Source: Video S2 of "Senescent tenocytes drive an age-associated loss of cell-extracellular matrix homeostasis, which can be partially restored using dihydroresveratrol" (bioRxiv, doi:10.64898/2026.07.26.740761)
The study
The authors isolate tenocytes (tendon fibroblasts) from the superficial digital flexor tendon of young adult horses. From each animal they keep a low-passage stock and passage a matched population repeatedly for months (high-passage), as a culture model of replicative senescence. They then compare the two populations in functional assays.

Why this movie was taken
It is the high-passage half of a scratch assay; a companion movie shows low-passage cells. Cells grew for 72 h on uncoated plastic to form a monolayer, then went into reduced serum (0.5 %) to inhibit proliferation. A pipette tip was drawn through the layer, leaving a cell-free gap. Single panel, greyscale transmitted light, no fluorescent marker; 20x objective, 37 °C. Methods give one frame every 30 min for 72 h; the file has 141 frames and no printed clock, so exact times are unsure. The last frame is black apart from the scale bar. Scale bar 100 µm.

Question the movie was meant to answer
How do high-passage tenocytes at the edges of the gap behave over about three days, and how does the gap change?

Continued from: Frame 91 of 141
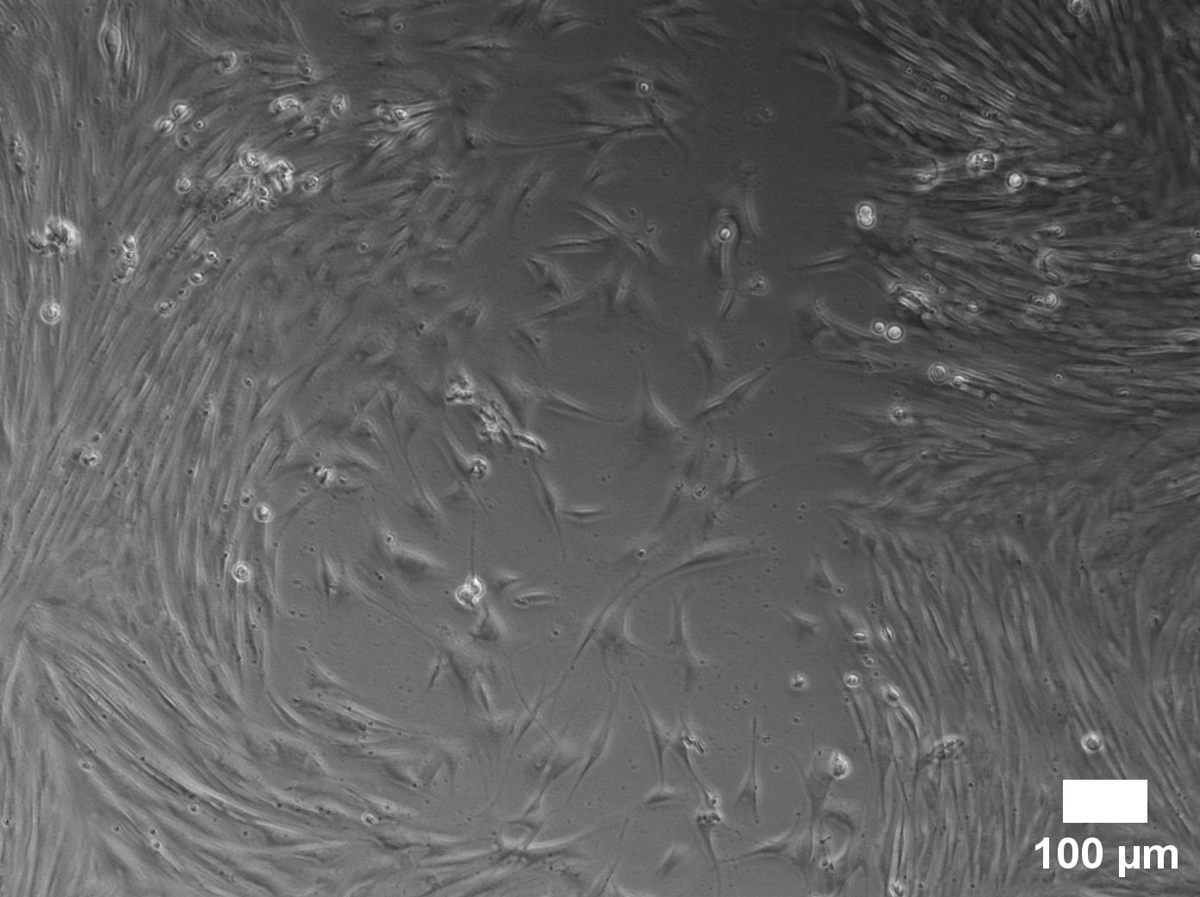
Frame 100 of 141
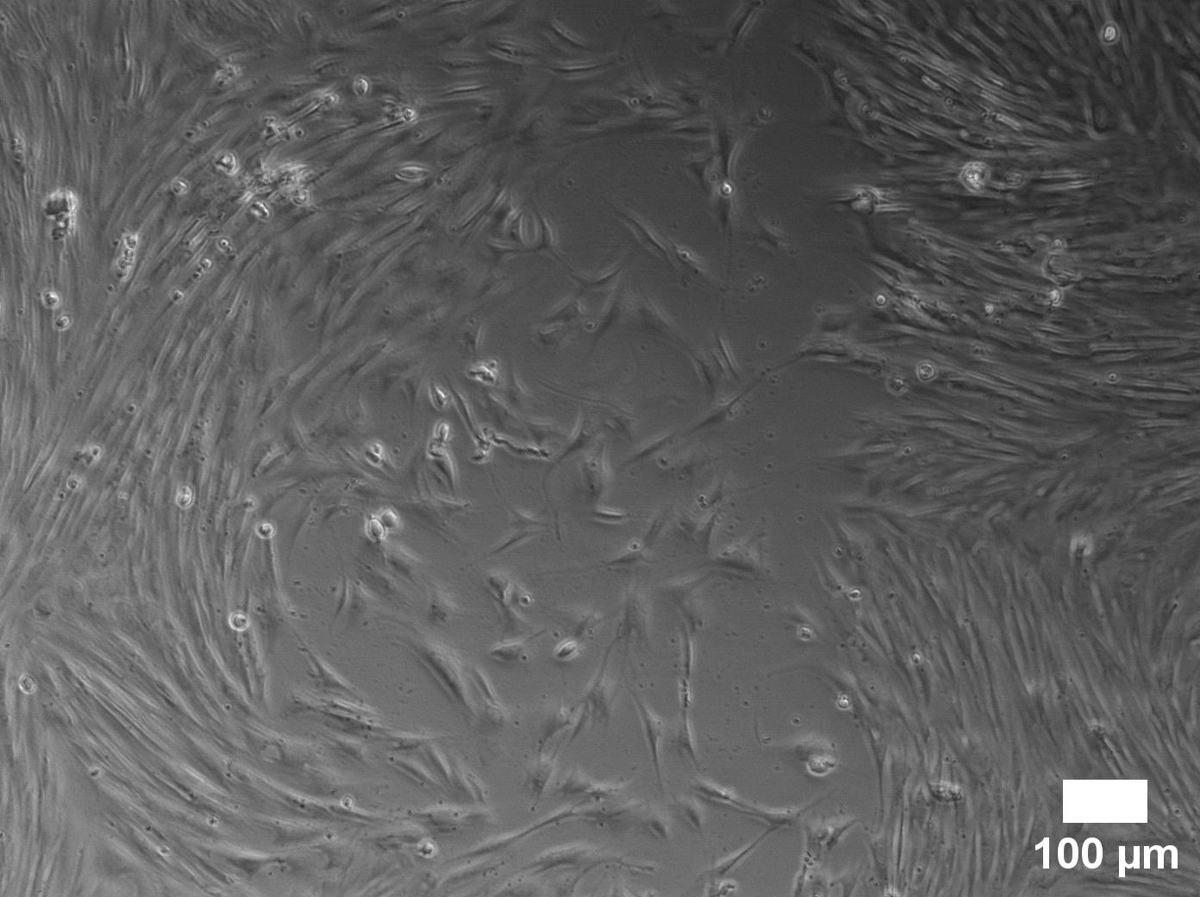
The tenocytes keep adding cells to the gap by division, but differ widely in how quickly they re-adhere. The mid-gap pair below the lower island is brisk: one refractile cell flattens into what look like two daughters within a nominal hour, then an adjacent cell rounds, becomes two-lobed and re-spreads in about 1.5 hours. A broad, flat cell nearer the clump-side straight edge also rounds and becomes two-lobed within an hour, but remains so for at least 2.5 hours, trailing a thin process. It probably cleaved normally and its daughters are slow to rebuild adhesions, though failed division or death remains possible.

Links keep turning over. The long curved cell no longer dominates the diagonal strand, whose cells now radiate from a new junction, while a thin chain again connects the oblique margin to free cells. Aligned cells fill in modestly below the upper clumps, yet the straight edges stay roughly 700 µm apart, so extra cells and contacts still do not produce coordinated closure.

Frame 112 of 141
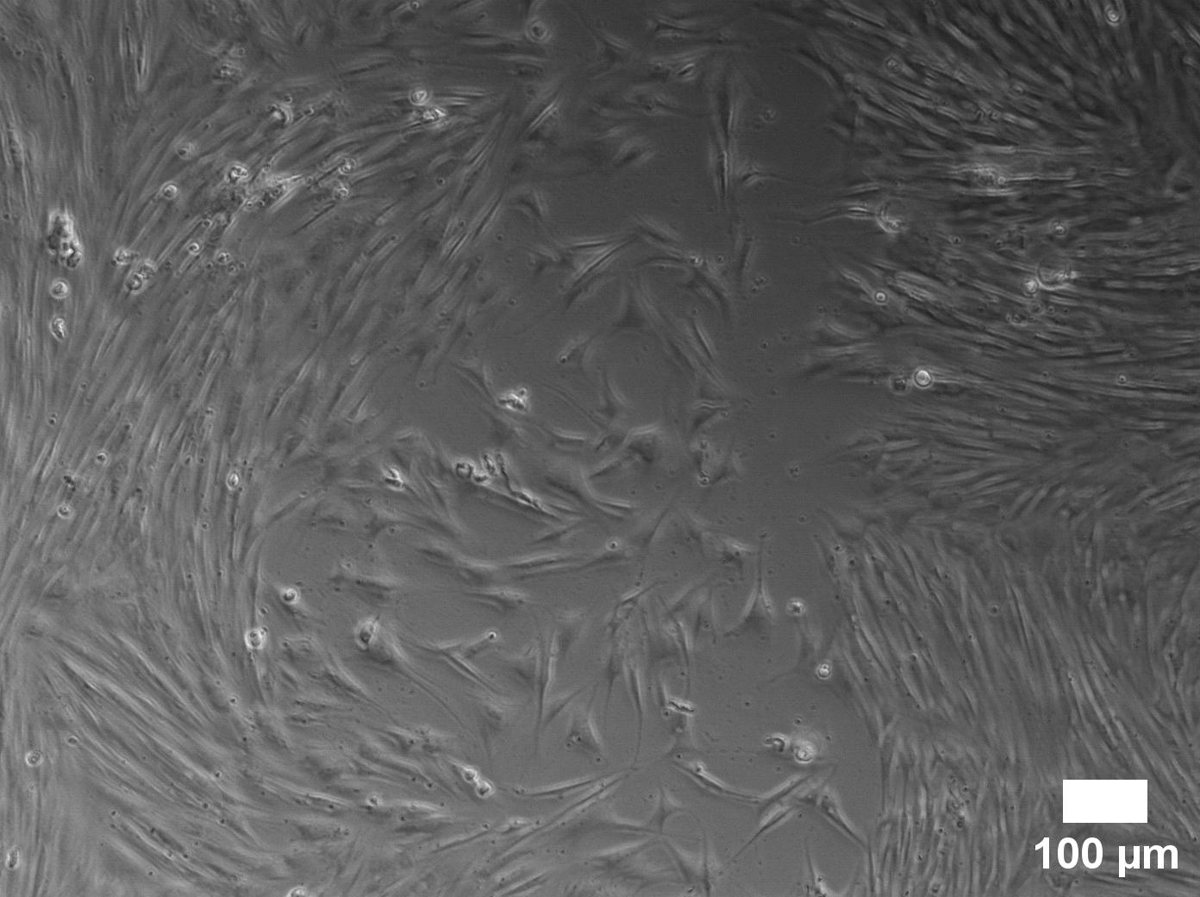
The tenocytes beside the upper clumps are now rebuilding sheet as well as scattering. Over a nominal six hours, their loosely filled border becomes a denser band of oblique spindles, aligned with the cells behind. Crowding from division and immigration probably lets contact guidance take hold. Smaller aligned patches form among the free cells too, so local order is emerging.

The slow two-lobed cell between the lower island and the clump-side straight edge finally flattens within about an hour, so its long rounded phase was delayed re-adhesion, not death. Elsewhere a cell ahead of the denser band rounds and re-spreads in about two hours.

The opposite sheet contributes little. Its thin chain to the free cells stretches, fades and is gone after three hours or so as the margin cell pulls back, and a largely bare strip roughly 100 µm wide persists beside it.

A refractile, lobed body just off that sheet's straight edge sits beside a flat living cell. A bright body has been present along that edge for more than a day, and no spread cell was seen to round up into it, so a dead cell or debris carried by living cells is likelier than a failed division.

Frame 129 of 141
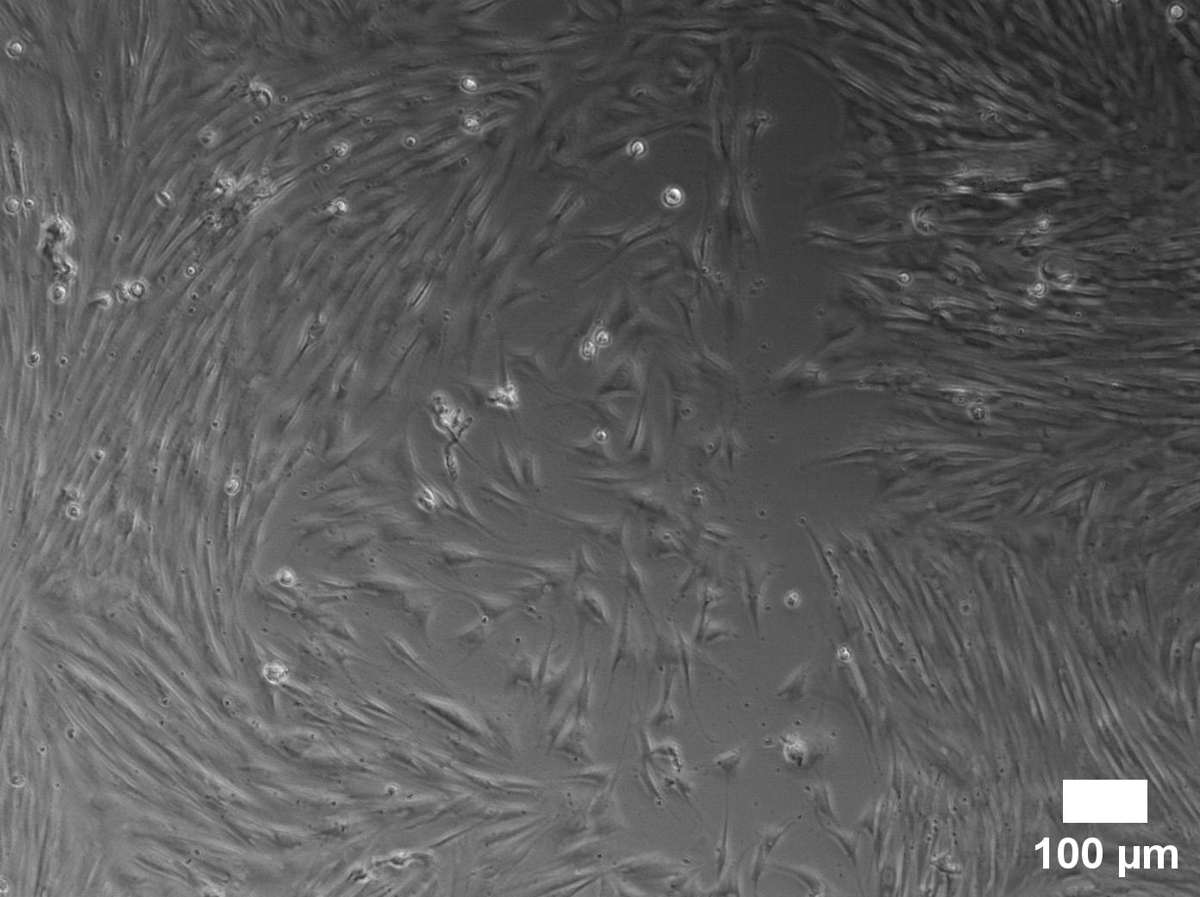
The tenocytes are closing the gap mainly from the clump-strewn side, by packing and aligning as much as by advancing. Over a nominal 8.5 hours, the dense oblique band extends into the bare pocket above the debris islands and merges with free cells there, while a lower stream fans farther toward mid-gap. The straight edge between them stays recognisable beside a thin bare sliver, so cells from elsewhere, plus local progeny, fill the space in front of it.

Divisions continue: several mid-gap cells become two-lobed and re-flatten within a nominal 1.5 hours or so. Higher up, a cell rounds and is two-lobed half an hour later; a spindle then lies beside one small body that stays round for at least three hours. One daughter may be slow to re-adhere, or dying. A flat neighbour rounds and becomes two-lobed near the end.

The opposite sheet lags, sending one leader roughly 50 µm outward and leaving a largely bare strip about 100 µm wide. The lobed clump near its straight edge stays refractile over a spread cell, as debris or a dead cell would.

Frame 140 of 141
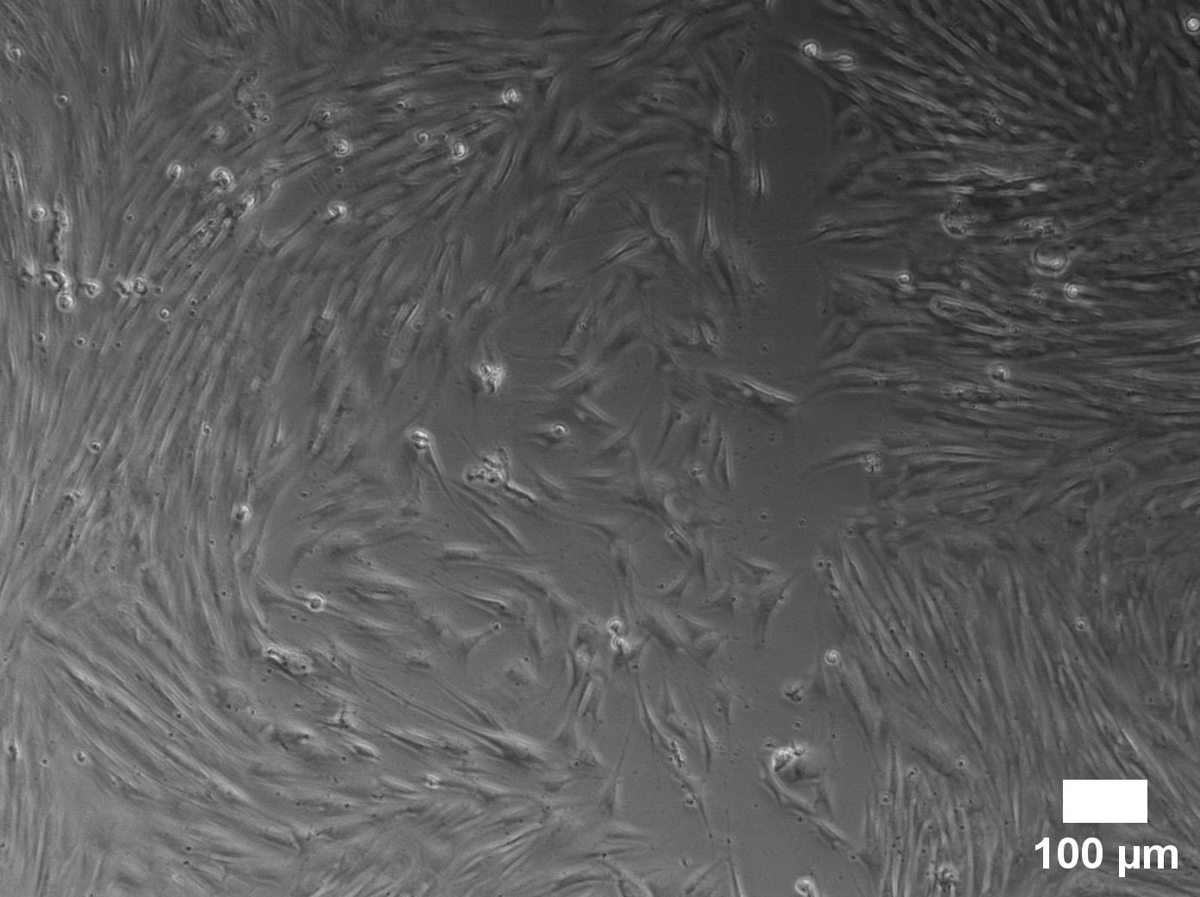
The tenocytes end the recording with a populated but unclosed gap, still filling it by division and local rearrangement more than by sheet advance. Over a nominal 5.5 hours, two-lobed cells in mid-gap and at the dense band's edge lose their refractility and spread within about an hour, while new lobed cells appear elsewhere. The small round body higher up flattens within half an hour, so slow re-adhesion now seems likelier than death. Its two-lobed neighbour stays rounded for about two hours, then flattens without a clear pair of daughters.

The debris-bearing groups go separate ways: one shifts about 60 µm along the cut and then partly back, another some 80 µm obliquely deeper, a third about 70 µm along the cut, so different living cells probably haul them. A leader from the opposite sheet appears to cross the bare strip and join the free cells, yet the margin behind it does not follow, and a strip of roughly 100 µm stays largely empty. The refractile clump there remains beside an elongated living cell.

These high-passage tenocytes can therefore migrate and divide; sustained, directed advance of both sheets is what they lack here. Any age-related loss needs the low-passage comparison.

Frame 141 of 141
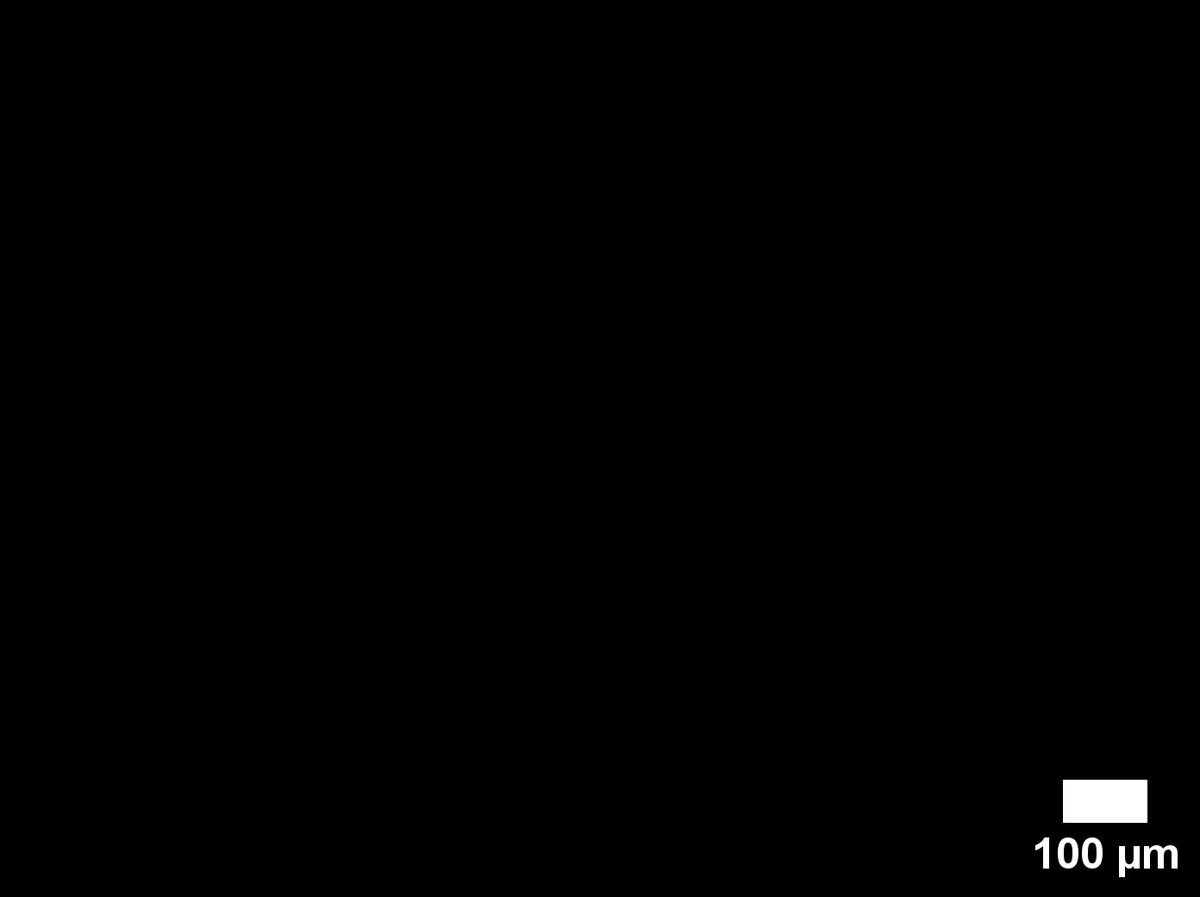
The tenocytes cannot be seen in this last frame, which is blank apart from the scale bar, so it says nothing about their survival, movement or division. Their last visible state is the one described at frame 140: a gap populated by loosely ordered, partly aligned cells, some of them rounded or two-lobed, with a strip of roughly 100 µm still largely bare beside the opposite sheet.

Whether that strip would have closed later is therefore unknown. The cells showed no sign of having finished their response, since rounding and rearrangement were still going on. Because division continued in low serum, the area they did fill reflects proliferation and migration together, and probably overstates how much migration alone achieved.

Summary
Scratching the sheet removes neighbours from one side of the edge tenocytes, which then migrate, probably through actin-driven protrusion, new adhesions and rear contraction. All times are nominal. The gap began about 800 µm wide. The margins settled over the first hour and advanced only about 20–50 µm in places by 4 h. From about 8 h, single cells escaped, stretched, turned and sometimes moved back; by 18 h, obliquely oriented or gap-pointing groups were following while the parallel edges barely moved. A free cell had probably divided by about 17 h, and from about 22 h rounding, cleaving and re-spreading became frequent, so division added cells despite 0.5% serum. From 32 to 45 h, free cells formed temporary links, but the straight edges stayed roughly 700 µm apart. From about 50 to 64 h, cells beside the upper clumps packed into an aligned band, probably through crowding and contact guidance. By 69.5 h, the gap was populated but unclosed, roughly a tenth of its original area still bare, mostly as a strip of about 100 µm beside the opposite sheet.

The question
The movie answers the descriptive question clearly for this field: high-passage edge tenocytes disperse, divide and partly realign, filling the gap unevenly without closing it by the last visible frame. Frame 1 sets the starting width, frames 18–37 show individual escape, frames 44–65 show frequent division, and frames 112–140 show aligned infilling and the remaining bare strip; frame 141 is blank. In the companion low-passage movie, both sheets advance on a broad front into a gap at least as wide; only small bare pockets remain by frame 78 (about 38 h) and none by frame 100. High-passage filling is thus slower and more scattered in this pair of fields. Whether passage impairs migration itself still needs replicate wells and animals, and division measured apart from movement, because both fill space. The movie cannot identify senescent cells, since no marker was used.

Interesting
1. Division was frequent from about 22 h. The population probably keeps a cycling fraction, perhaps stimulated by wounding. I am confident that cells divided, but not about the trigger. EdU with a senescence marker, in wounded and intact layers, would test this; a mitotic inhibitor would isolate migration.

2. Parallel edges stayed nearly fixed while oblique or gap-pointing regions more often sent out streams. Local alignment may govern collective exit, but it is not the whole story: one gap-pointing corner stalled for hours, and much of the final bare strip lies beside gap-pointing cells. Confidence is low to moderate, since debris and scratch damage also differ along the margins. Grooved substrates, with removable barriers instead of scratching, could set orientation cleanly.

3. One long-tailed cell stayed tethered for many hours, then jumped about 130 µm back along its tail around 30 h. The cell rounded just before it recoiled; other cells dismantle focal adhesions on entering mitosis (PMC9106588), so mitotic release of the front, with the tail still anchored, is one explanation. Slow adhesion turnover at the tail could be another part. I am confident of the recoil but unsure of its cause, as division was not clearly seen. Live paxillin and DNA labels, with traction-force imaging at both passages, would separate these.

